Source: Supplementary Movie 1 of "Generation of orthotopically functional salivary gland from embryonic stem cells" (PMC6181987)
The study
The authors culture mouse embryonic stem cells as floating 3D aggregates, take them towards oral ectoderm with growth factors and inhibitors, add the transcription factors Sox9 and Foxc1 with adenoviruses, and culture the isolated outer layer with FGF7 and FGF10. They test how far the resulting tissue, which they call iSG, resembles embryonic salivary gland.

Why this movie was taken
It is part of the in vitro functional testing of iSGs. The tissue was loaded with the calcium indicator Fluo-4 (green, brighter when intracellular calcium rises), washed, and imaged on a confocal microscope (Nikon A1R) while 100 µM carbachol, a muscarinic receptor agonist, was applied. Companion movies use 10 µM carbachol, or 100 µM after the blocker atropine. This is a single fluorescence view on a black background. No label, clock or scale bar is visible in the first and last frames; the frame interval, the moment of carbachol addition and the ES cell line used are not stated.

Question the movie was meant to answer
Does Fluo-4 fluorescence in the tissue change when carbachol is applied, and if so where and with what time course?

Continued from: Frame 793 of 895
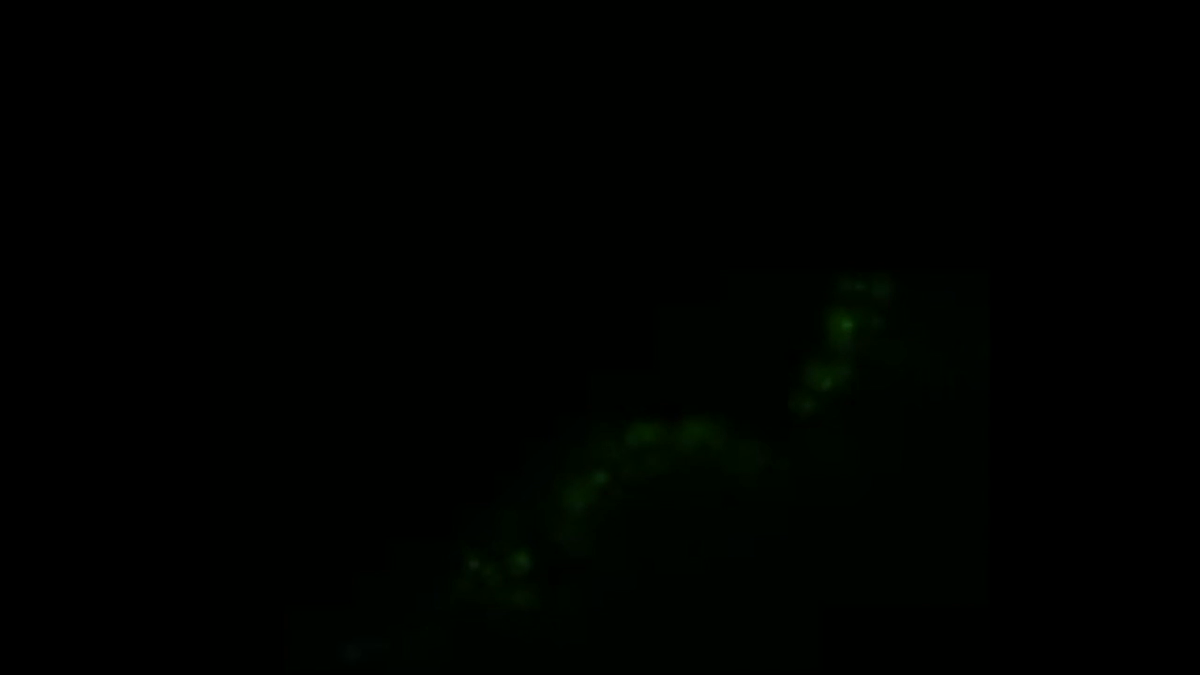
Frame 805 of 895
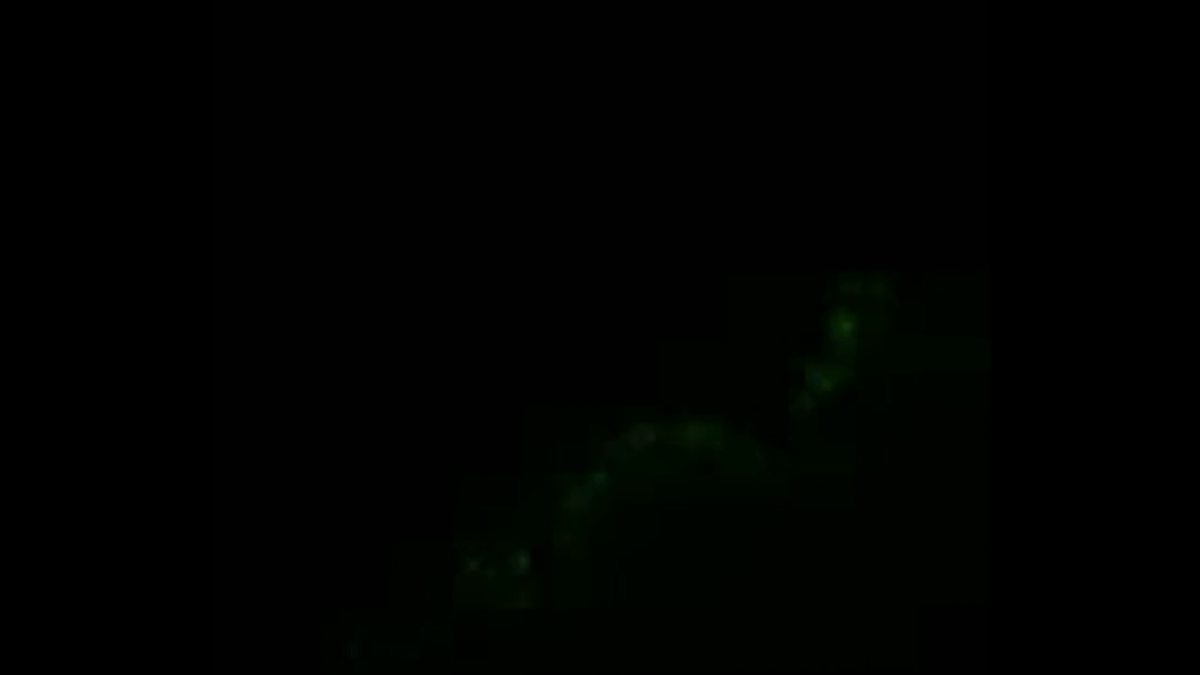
The cells are probably still near rest; this interval gives no good evidence of a new fall. Fluo-4 looks weaker and flatter in cells along the whole band in a single step at about frame 805, most clearly in one of the paired cells at the top of the arch, the lower arch cell and the round cell beyond the gap. The same cells also lose their hue and take on blocky edges, which a single dye losing calcium would not do, so video compression probably explains the change.

A sudden washout of carbachol could lower calcium in many cells together, but it would not alter the signal this way, and little raised calcium was left to lose. The brightest cell at the first-responding end, the other paired cell and the spot beside the lower arch cell remain visible, and no cell shows a second release. The dip below the earlier baseline is therefore no sign that calcium has fallen under its resting level.

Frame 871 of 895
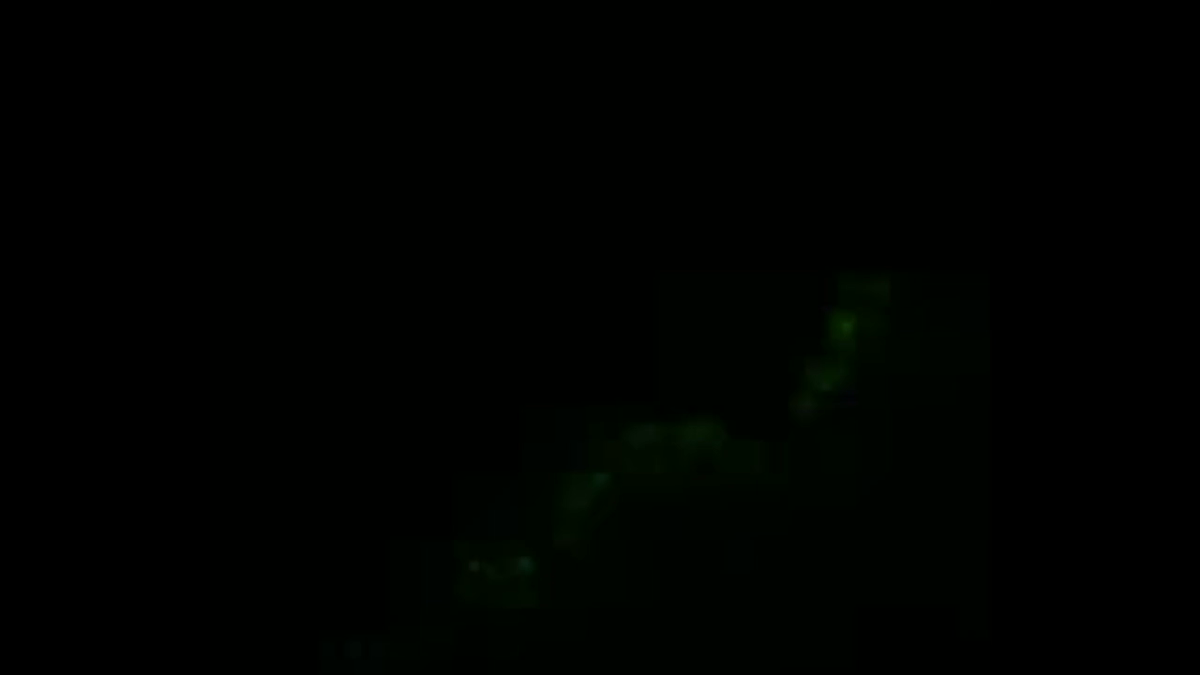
The cells remain near rest, with no second release and no resolvable further fall. Fluo-4 stays nearly constant for most of the interval in the brightest cell at the first-responding end, the paired cells at the top of the arch and the lower arch cell. Cells along the whole band then change outline and texture together at about frame 853 and hold steady again, which fits another compression refresh rather than calcium moving.

The round cell beyond the gap changes shape in that same step, so its shape is poor evidence about its calcium or focus. The absence of a continuing drop also argues against a carbachol washout around the previous frame.

Calcium supply and pumping are probably balanced at or close to rest; dye loss and compression leave room for a slight remaining elevation. As for the trigger, tissue pretreated with atropine shows no comparable rise in its companion movie, which supports a muscarinic response, with the caution that each condition is one recording.

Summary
The tissue is an epithelium grown from mouse ES cells. In native salivary acini, muscarinic receptors act through Gq and IP3 to release stored calcium, and calcium entry sustains the rise (PMC12939591). The calcium then opens the ion channels that drive fluid secretion. Fluo-4 reports only the calcium step.

The cells stayed at rest until about frame 251, apart from a small initial brightening that was a video-start effect. Cells at one end rose by frame 253, the first arch cells by 255, most of the arch by 257–261, and cells beyond the gap by 261–265. Fluo-4 crested at about frames 280–305, with strong responders at three to four times baseline. It then fell at once, without a level plateau or visible oscillations: about 60% of the rise was left at frame 377, a third at 425, a fifth at 473, a tenth at 519. From about frame 631 it was close to the level before stimulation, with no second release.

Pumps outpacing release and entry probably explain most of the fall. The flat baseline, and the slow fade in the atropine companion, make bleaching a minor part. Focus adds some unevenness, and the dips at frames 805 and 853 are compression.

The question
Fluo-4 clearly rises: frames 1–251 are the baseline, and frames 253–265 the onset. Nearly all visible cells along the band respond, strongly in some and weakly in others, starting at one end and reaching the opposite end last, with small departures from spatial order. The rise is steep, the crest broad, and the signal returns to about its starting level over some 300 frames. A slight calcium excess could be hidden by dye loss.

Carbachol is the likely trigger, although its addition is not marked. The 10 µM companion begins to rise within about ten frames of the same point, with a smaller and patchier response; after atropine no comparable rise occurs there. That supports a muscarinic, probably dose-dependent response, but each condition is one recording. Without a frame interval, latency and decay cannot be given in seconds. Secretion is not shown.

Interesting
1. Cells join in an orderly sequence within about twelve frames, yet one arch cell starts after a cell farther along. Bath delivery may set the broad order, with receptor number, access or coupling adjusting each cell. The sequence is fairly secure, the cause is not. Fast perfusion with a tracer dye, with and without a gap-junction blocker, would test this.

2. Strong and weak responders lie side by side, and weak ones can start early, as the outer arch cell does. They could be different cell types, such as acinar-like and duct-like cells, or cells at different stages of maturity. This is a guess, since dye load and depth also vary. Ratiometric imaging followed by staining the same cells for M3, aquaporin-5 and keratins would help.

3. The response is transient: after the crest, calcium falls smoothly back instead of holding the sustained elevation that store-operated entry gives in native acini. Weak entry, receptor desensitisation, or dilution of the drug could each do this. The time course is secure, the cause is open. Continuous perfusion, calcium-free medium or an Orai blocker, a second carbachol dose and a bleaching control would separate these.

